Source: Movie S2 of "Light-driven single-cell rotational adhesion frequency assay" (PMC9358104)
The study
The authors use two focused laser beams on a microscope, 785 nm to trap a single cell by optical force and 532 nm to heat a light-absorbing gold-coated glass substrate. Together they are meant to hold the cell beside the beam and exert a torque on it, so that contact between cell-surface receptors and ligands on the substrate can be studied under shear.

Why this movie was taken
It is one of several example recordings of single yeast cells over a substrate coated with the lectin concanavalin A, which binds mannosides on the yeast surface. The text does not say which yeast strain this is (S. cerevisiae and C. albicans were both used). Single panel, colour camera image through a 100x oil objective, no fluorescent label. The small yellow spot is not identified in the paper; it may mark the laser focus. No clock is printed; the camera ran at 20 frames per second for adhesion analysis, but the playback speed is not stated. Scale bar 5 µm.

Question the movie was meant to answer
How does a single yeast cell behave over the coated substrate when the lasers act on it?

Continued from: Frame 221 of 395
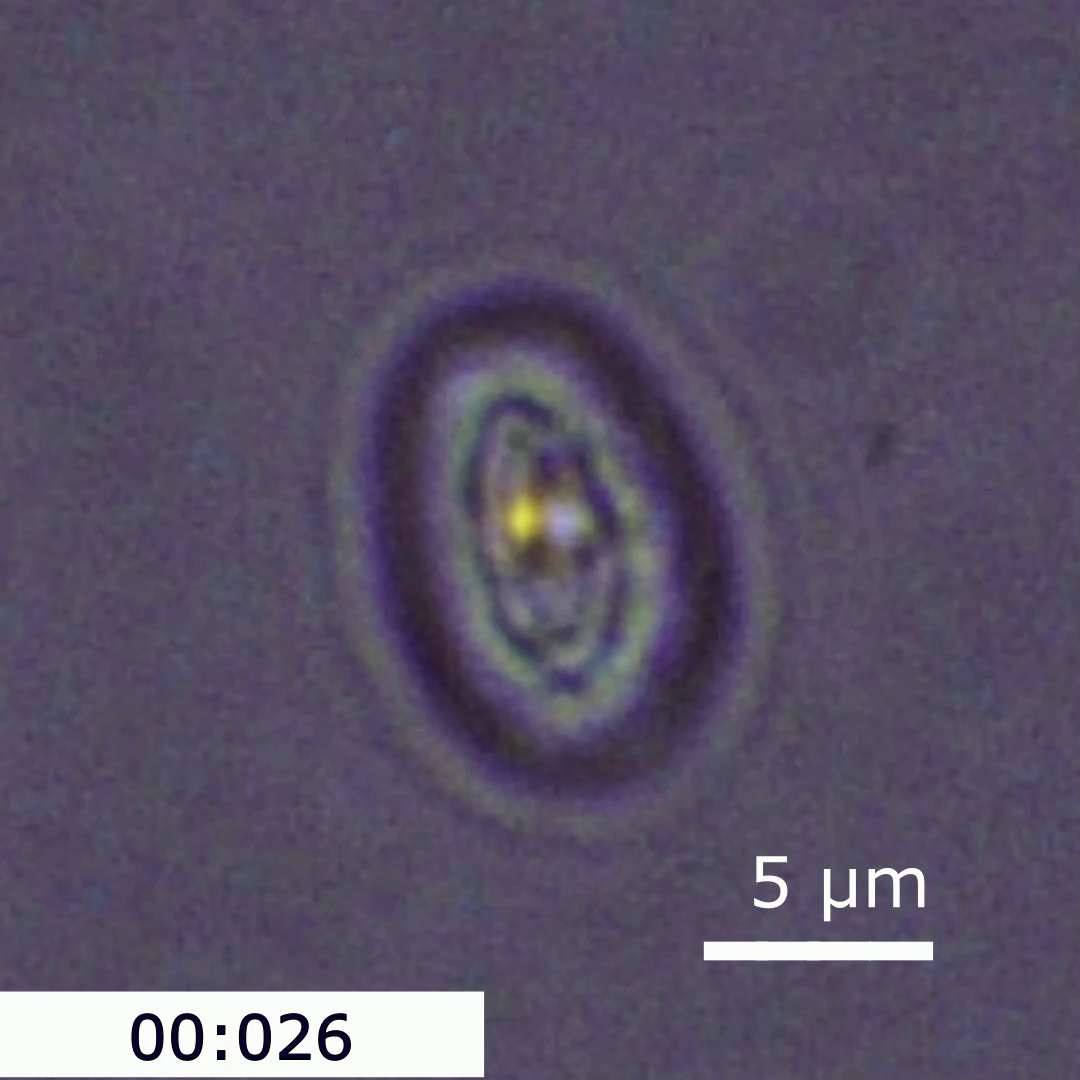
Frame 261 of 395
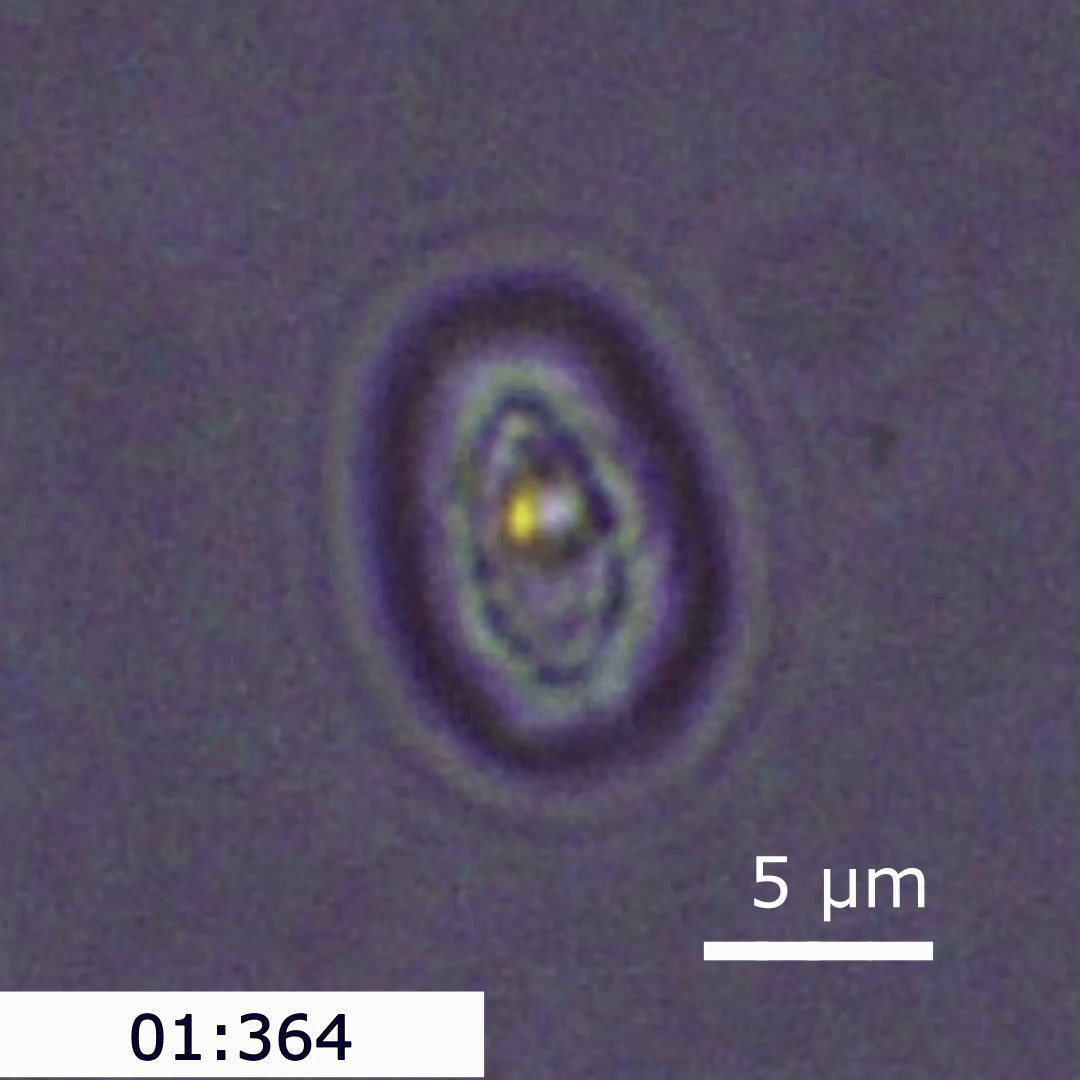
The yeast cell is caught over the presumed laser focus: it stops abruptly, and from then on neither moves nor rolls. It covers a last 0.2-0.3 µm by about frame 223, then halts within one or two frames, its centre about 0.6 µm from the focus. A cell easing into an optical trap should slow gradually as the restoring force fades, so a stop this sudden could mark wall mannans binding concanavalin A, although firm contact with the substrate could do the same.

The interior change seen last time also ends at frame 223, so whatever roll, tip or height change had begun was arrested together with the travel. The long axis makes a final turn of about 3° by frame 230, as if pivoting on its contact, and then holds. Afterwards the centre stays within about 0.02 µm and the interior pattern hardly changes for over a second. In companion recordings of this assay, cells over the beam change their interior pattern within 0.2-0.3 s because they roll. This cell does not, which favours a hold by the surface; a heating beam that is off would also explain it, and the recording does not report that.

The clock advances 1.338 over 40 frames, showing that it counts seconds and milliseconds, at about 30 frames per second.

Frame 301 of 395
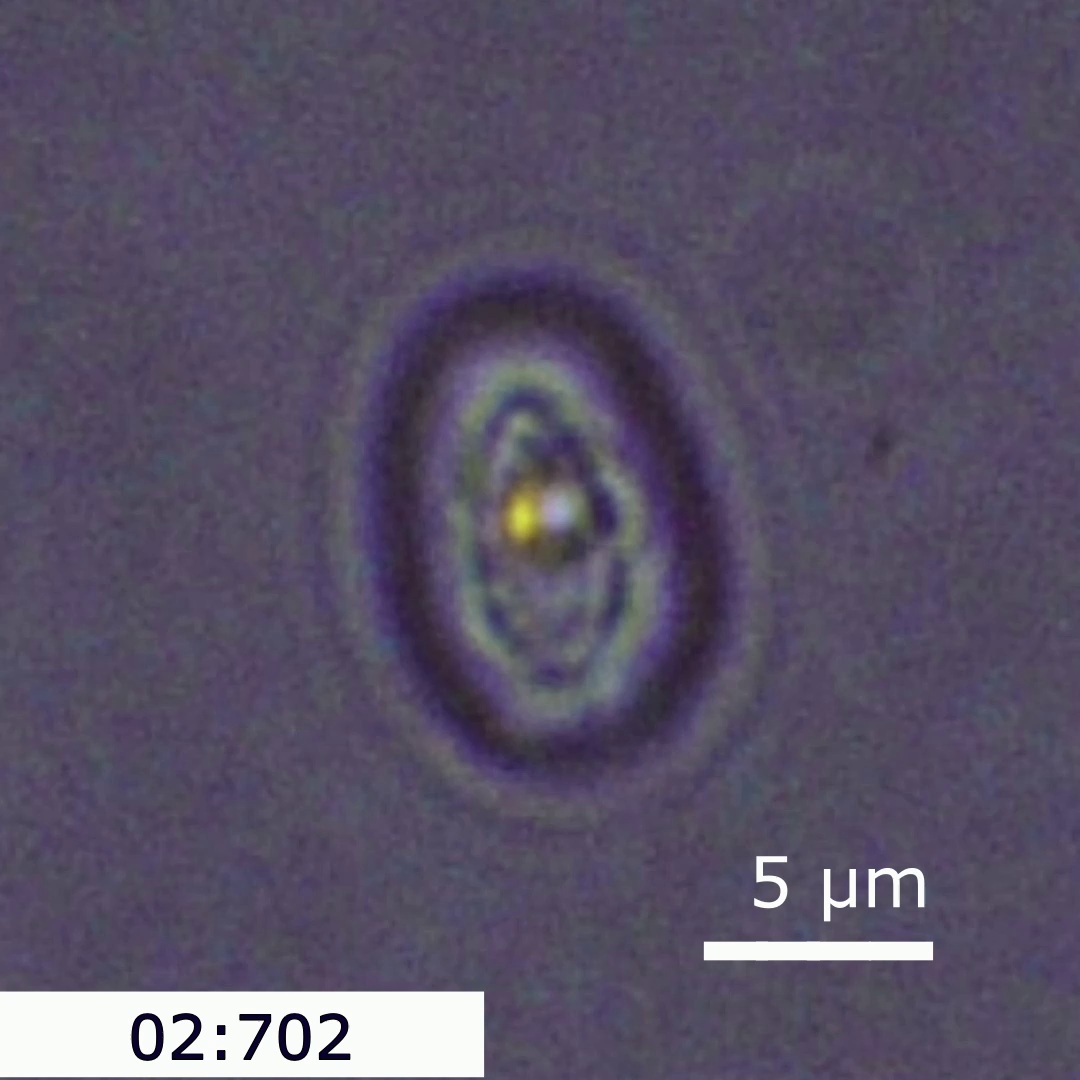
The yeast cell stays fixed over the presumed laser focus for another 1.34 s, with no travel, rolling or sustained turning. Its centre scatters by only about 0.02 µm, against roughly 0.2 µm of sideways jitter while it was free. A stiff optical trap could hold the position this well.

The steady orientation is more informative. The long axis keeps its angle except for one small turn of about 2° near frames 264-270, accompanied by a shift of about 0.04 µm, perhaps a slight re-seating of the contact. While free, this same cell swung 12° one way and 17° back, each in about a second, and a simple round trap would not stop it turning about the beam. The interior pattern is also unchanged, so the cell is neither rolling nor tipping upright. Mannan-concanavalin A bonds are now the likeliest restraint. Close contact with the substrate, or a beam that is not perfectly round, could contribute; only removing or shifting the beam, or applying a clear torque, would separate adhesion from trapping.

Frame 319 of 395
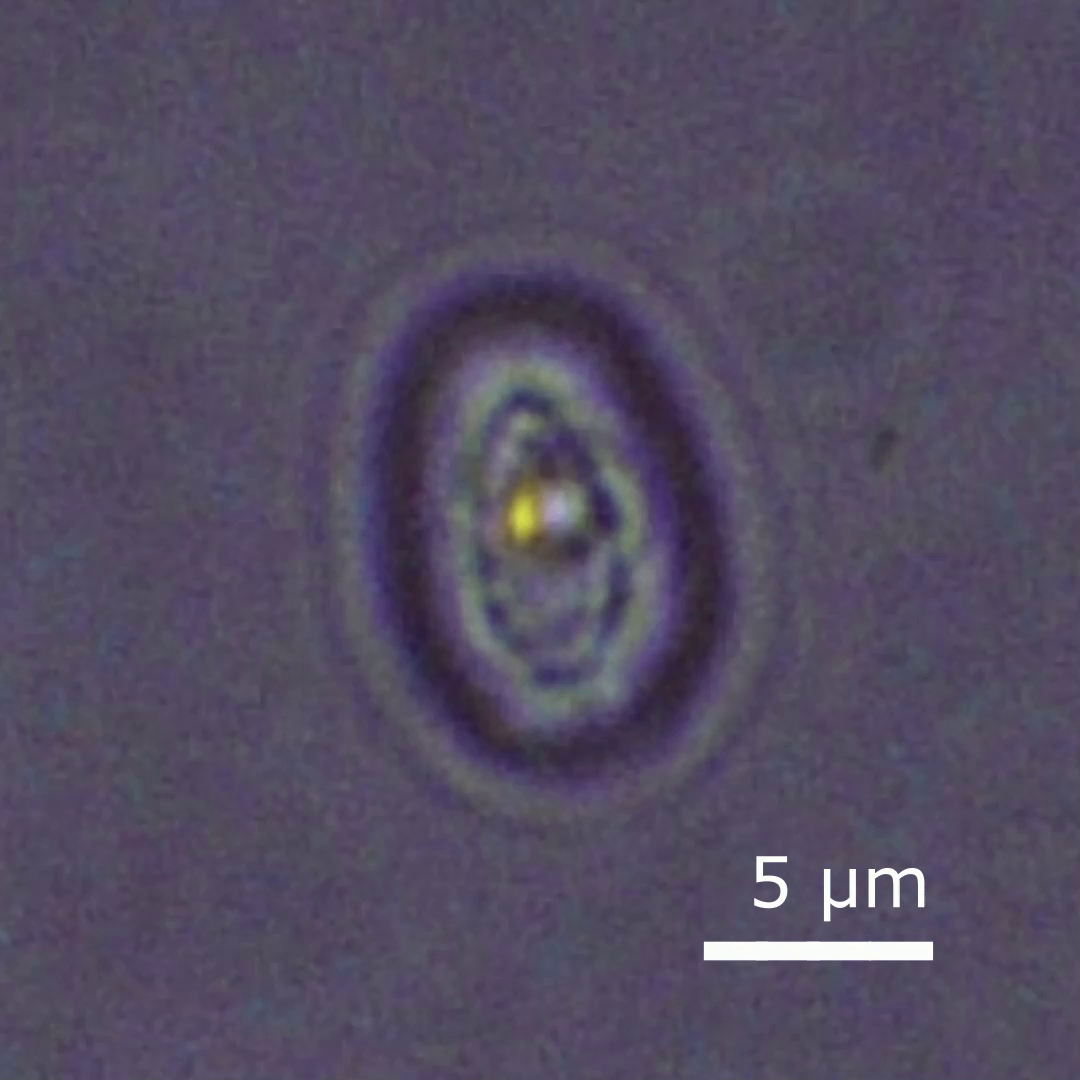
The yeast cell stays fixed over the presumed laser focus, with no measurable travel, turn or change of interior pattern over about 0.6 s. It has now been still for roughly 3.2 s since it stopped, its long axis steady to about 2° and its interior pattern essentially unchanged. Companion cells held over the beam in this assay roll far enough to lose their interior pattern several times over in such a period. Newly formed mannan-concanavalin A bonds best explain the restraint, and longer contact would let more of them form. The driving heat could instead be absent, and drag close to the substrate remains possible.

The clock, last seen at 3.238 s, is gone by the current frame, so it probably timed the cell's contact or dwell over the beam. The laser spot is still present and the cell has not responded to the end of that period, so adhesion and trapping still need a mechanical test to be told apart.

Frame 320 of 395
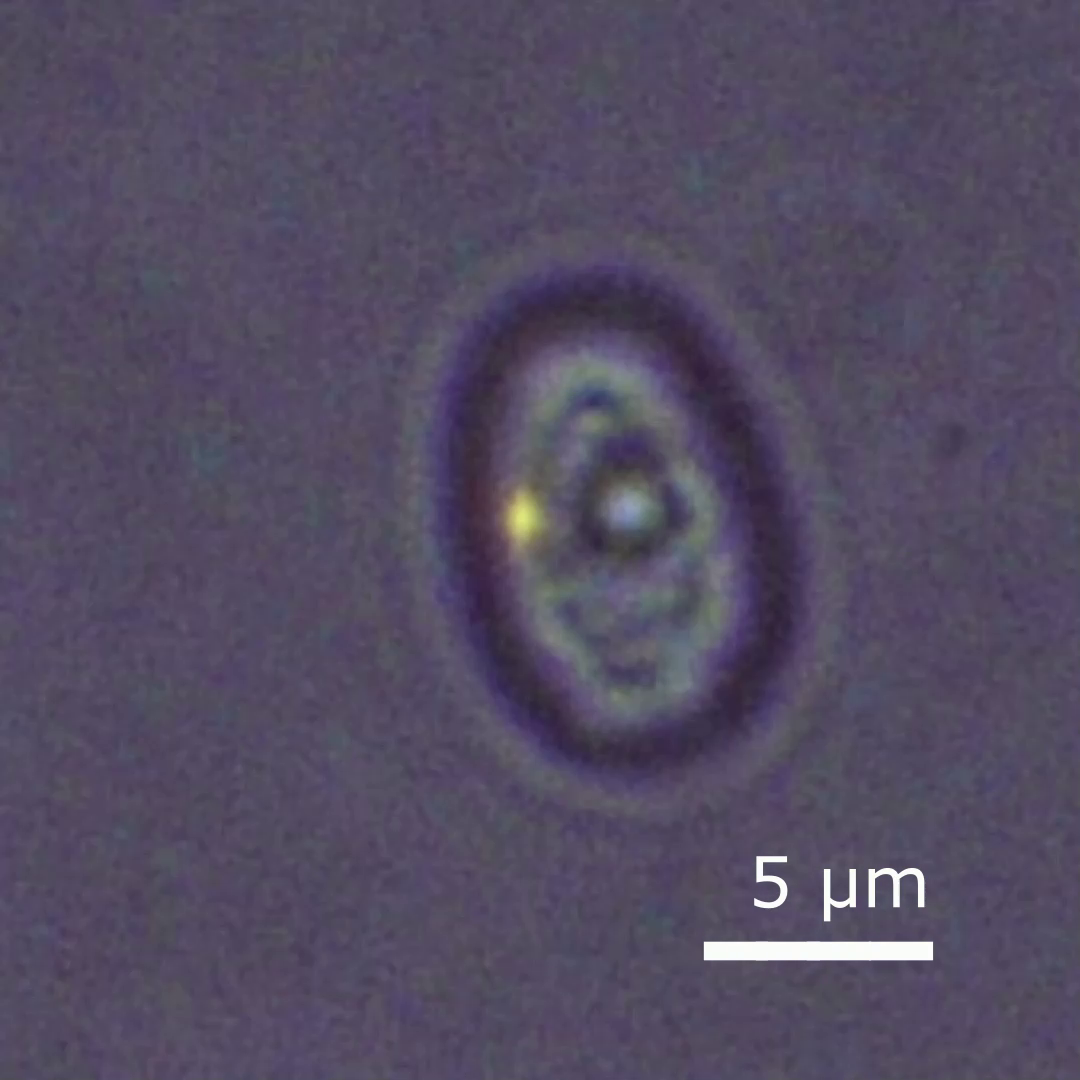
The yeast cell now moves with its substrate and out of the presumed laser focus, a strong sign that wall mannans are bound to concanavalin A. In one frame the cell shifts about 1.55 µm, leaving its centre roughly 2.1 µm from the focus. The nearby speck shifts the same distance in the same direction, to within about 0.05 µm, while the laser spot stays put. The stage was therefore probably displaced, carrying cell and surface together.

A cell held only by the trap should have lagged behind, so several lectin bonds formed during the dwell probably hold it. Fluid dragged along with the chamber could still have swept a loosely trapped cell out; whether it slides back to the beam, or turns, should tell. The long axis barely turns, and the interior spot moves with the cell and keeps its place, its sharper dark ring probably a focus change. The pattern inside stays much as it was during the dwell, so the laser light was not what created it.

One correction: the speck lies on the substrate, not the optics, so the earlier approach was real movement over the lectin, not stage drift.

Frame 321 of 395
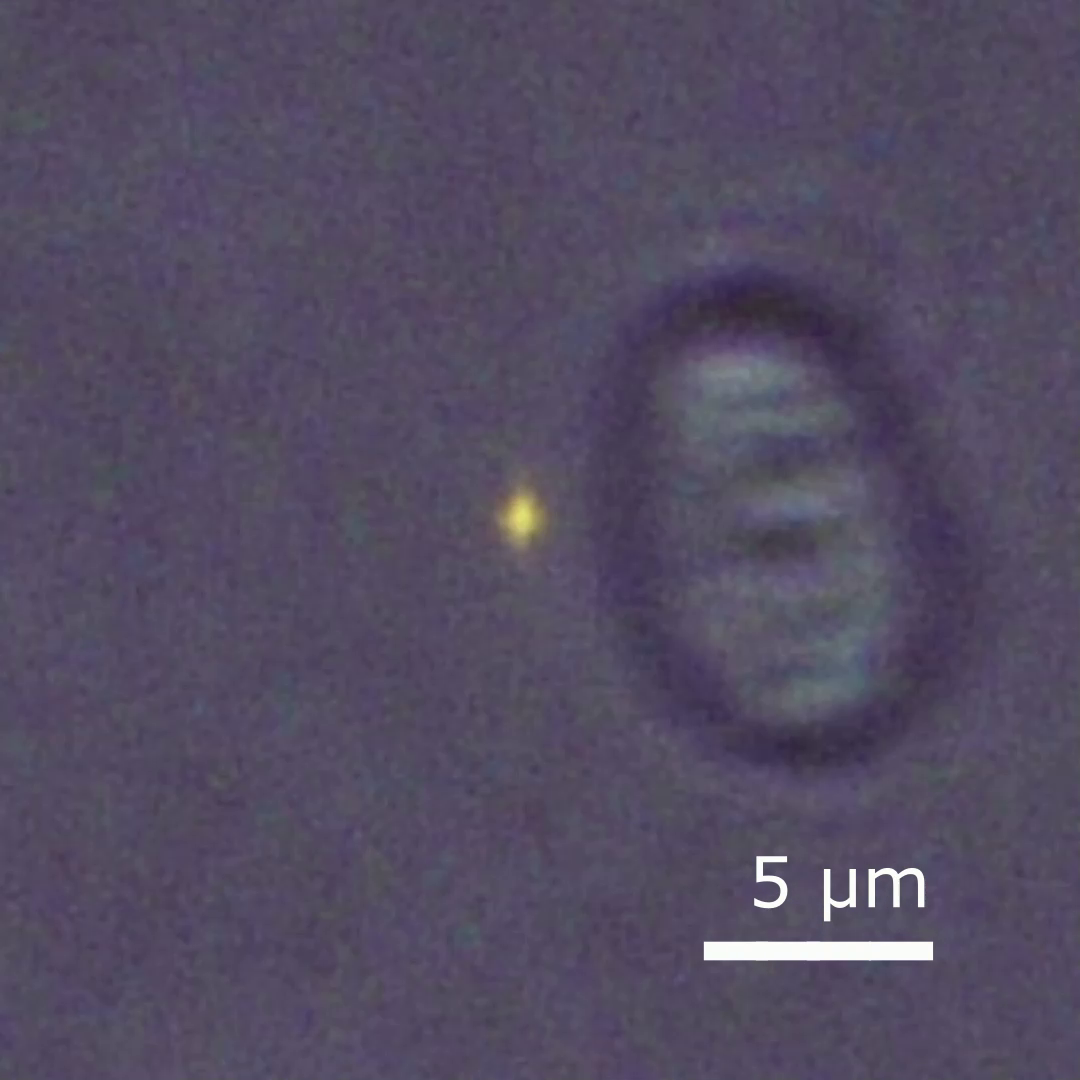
The yeast cell is carried completely clear of the presumed laser focus, so the optical trap no longer controls its position. Its centre moves another 3.5 µm or so in one frame, about twice the previous step, to roughly 5.7 µm from the focus, which stays put. The smearing of the interior granules along the direction of travel is motion during the exposure, not a change inside the cell. At the clock's rate the speed is roughly 100 µm/s, far beyond diffusion or the earlier thermal pull, so continued stage displacement is the likely cause.

Riding along without visibly being held back fits wall mannans bound to concanavalin A by several bonds. Fluid moving with the chamber could also drag a weakly trapped cell out, however, and the substrate speck is no longer visible to show whether cell and surface stay in step. The long axis keeps nearly its angle. Whether the cell creeps back to the beam once the motion stops remains the better test.

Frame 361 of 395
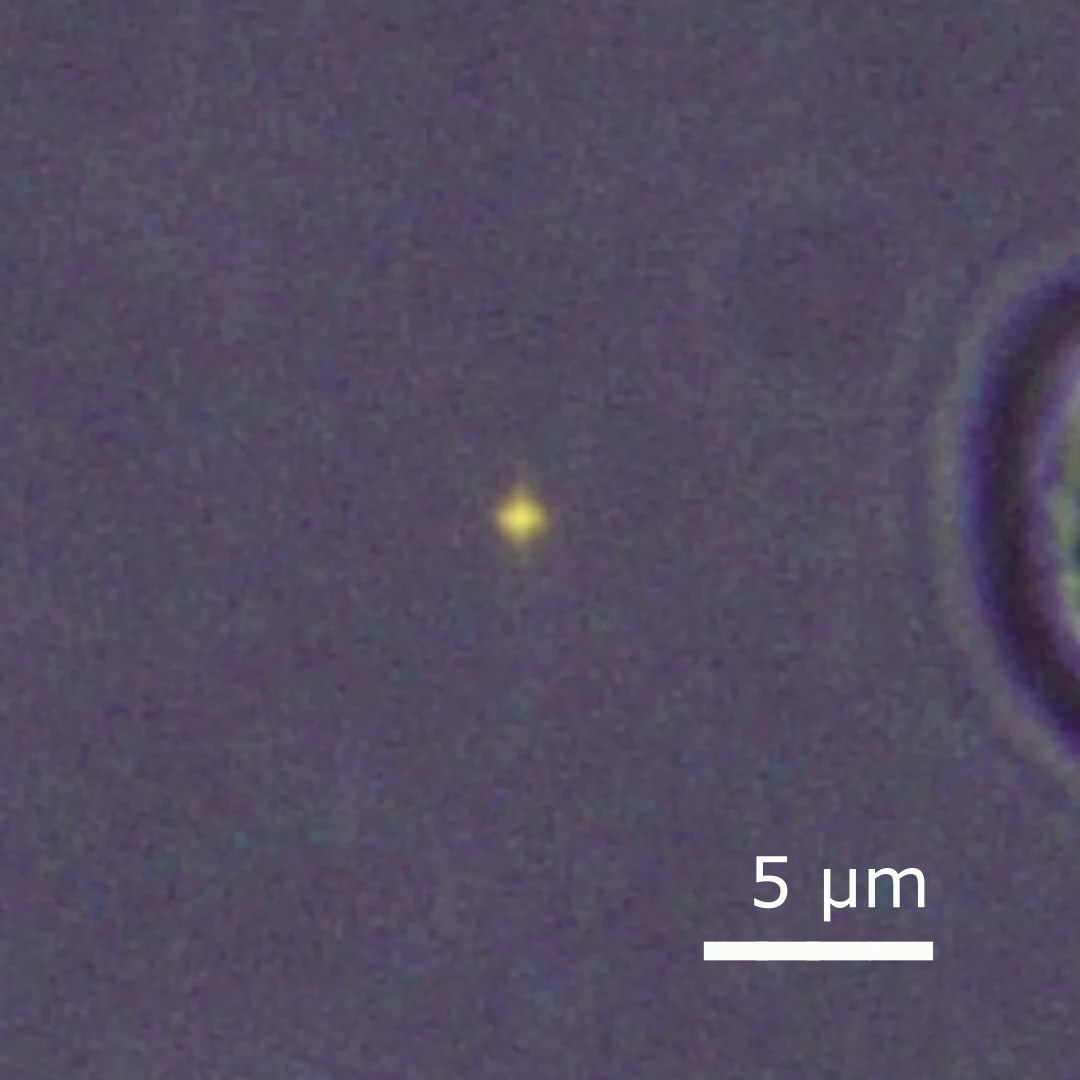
The yeast cell is carried right out of the laser's reach, then brought back unchanged in pose. It speeds up to roughly 7 µm per frame at frame 322, is out of view from 323 to 349, and re-enters from the same side at frame 350, coming to rest by about 352. Yeast cannot swim, so this is probably a stage movement reversed. The visible flank matches the flank of the cell during its dwell in shape, with its tilt within about 1° and its sideways position within about 0.2 µm, so it is very probably the same cell.

That match is the informative part. For about a second the cell was out of the beam, yet it came back in the same orientation, whereas the free cell earlier swung by more than 10° in a similar time. This fits wall mannans held by concanavalin A at several points. A cell merely carried with the fluid of a closed chamber could return to the same place, but would be expected to have turned. The cell then stays put to frame 361, about 0.3 s, its dark near rim just over 10 µm from the presumed focus. So short a pause this far out proves little on its own. Rolling cannot be judged from so little of the cell, but adhesion is now the better supported reading.

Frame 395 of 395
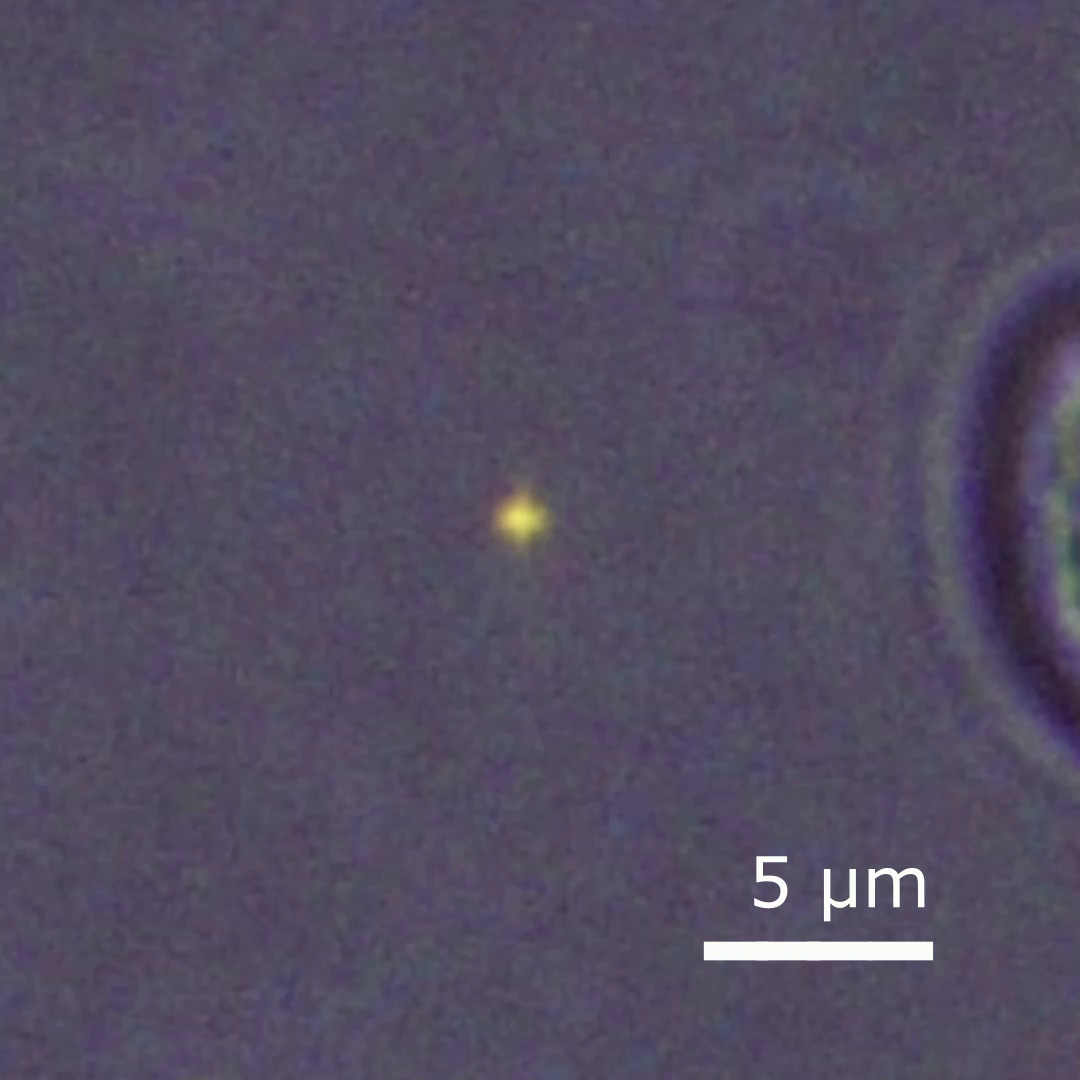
The yeast cell stays where it came to rest, with no sign of working loose from the lectin. Its flank creeps about 0.2 µm toward the presumed laser focus between frames 361 and about 375, as one slow, smooth shift, then holds, slipping back slightly at the very end. Its frame-to-frame scatter is no larger than during the dwell, so this does not look like the free jittering of the approach. Stage settling is the simplest explanation; slack in a few bonds could also allow so small a shift. No clear substrate mark is in view to decide. The flank keeps the tilt it had over the beam, so the cell has not turned.

There is no steady return to the beam in just over a second, but its near rim is still about 10 µm away, where any pull should be weak.

The recording thus ends having shown capture, an abrupt stop over the beam, a still dwell, and transport out and back with the pose unchanged. Together these fit wall mannans bound to concanavalin A directly on arrival, without a phase of sustained rolling. The strength of those bonds under rotational shear was not measured here.

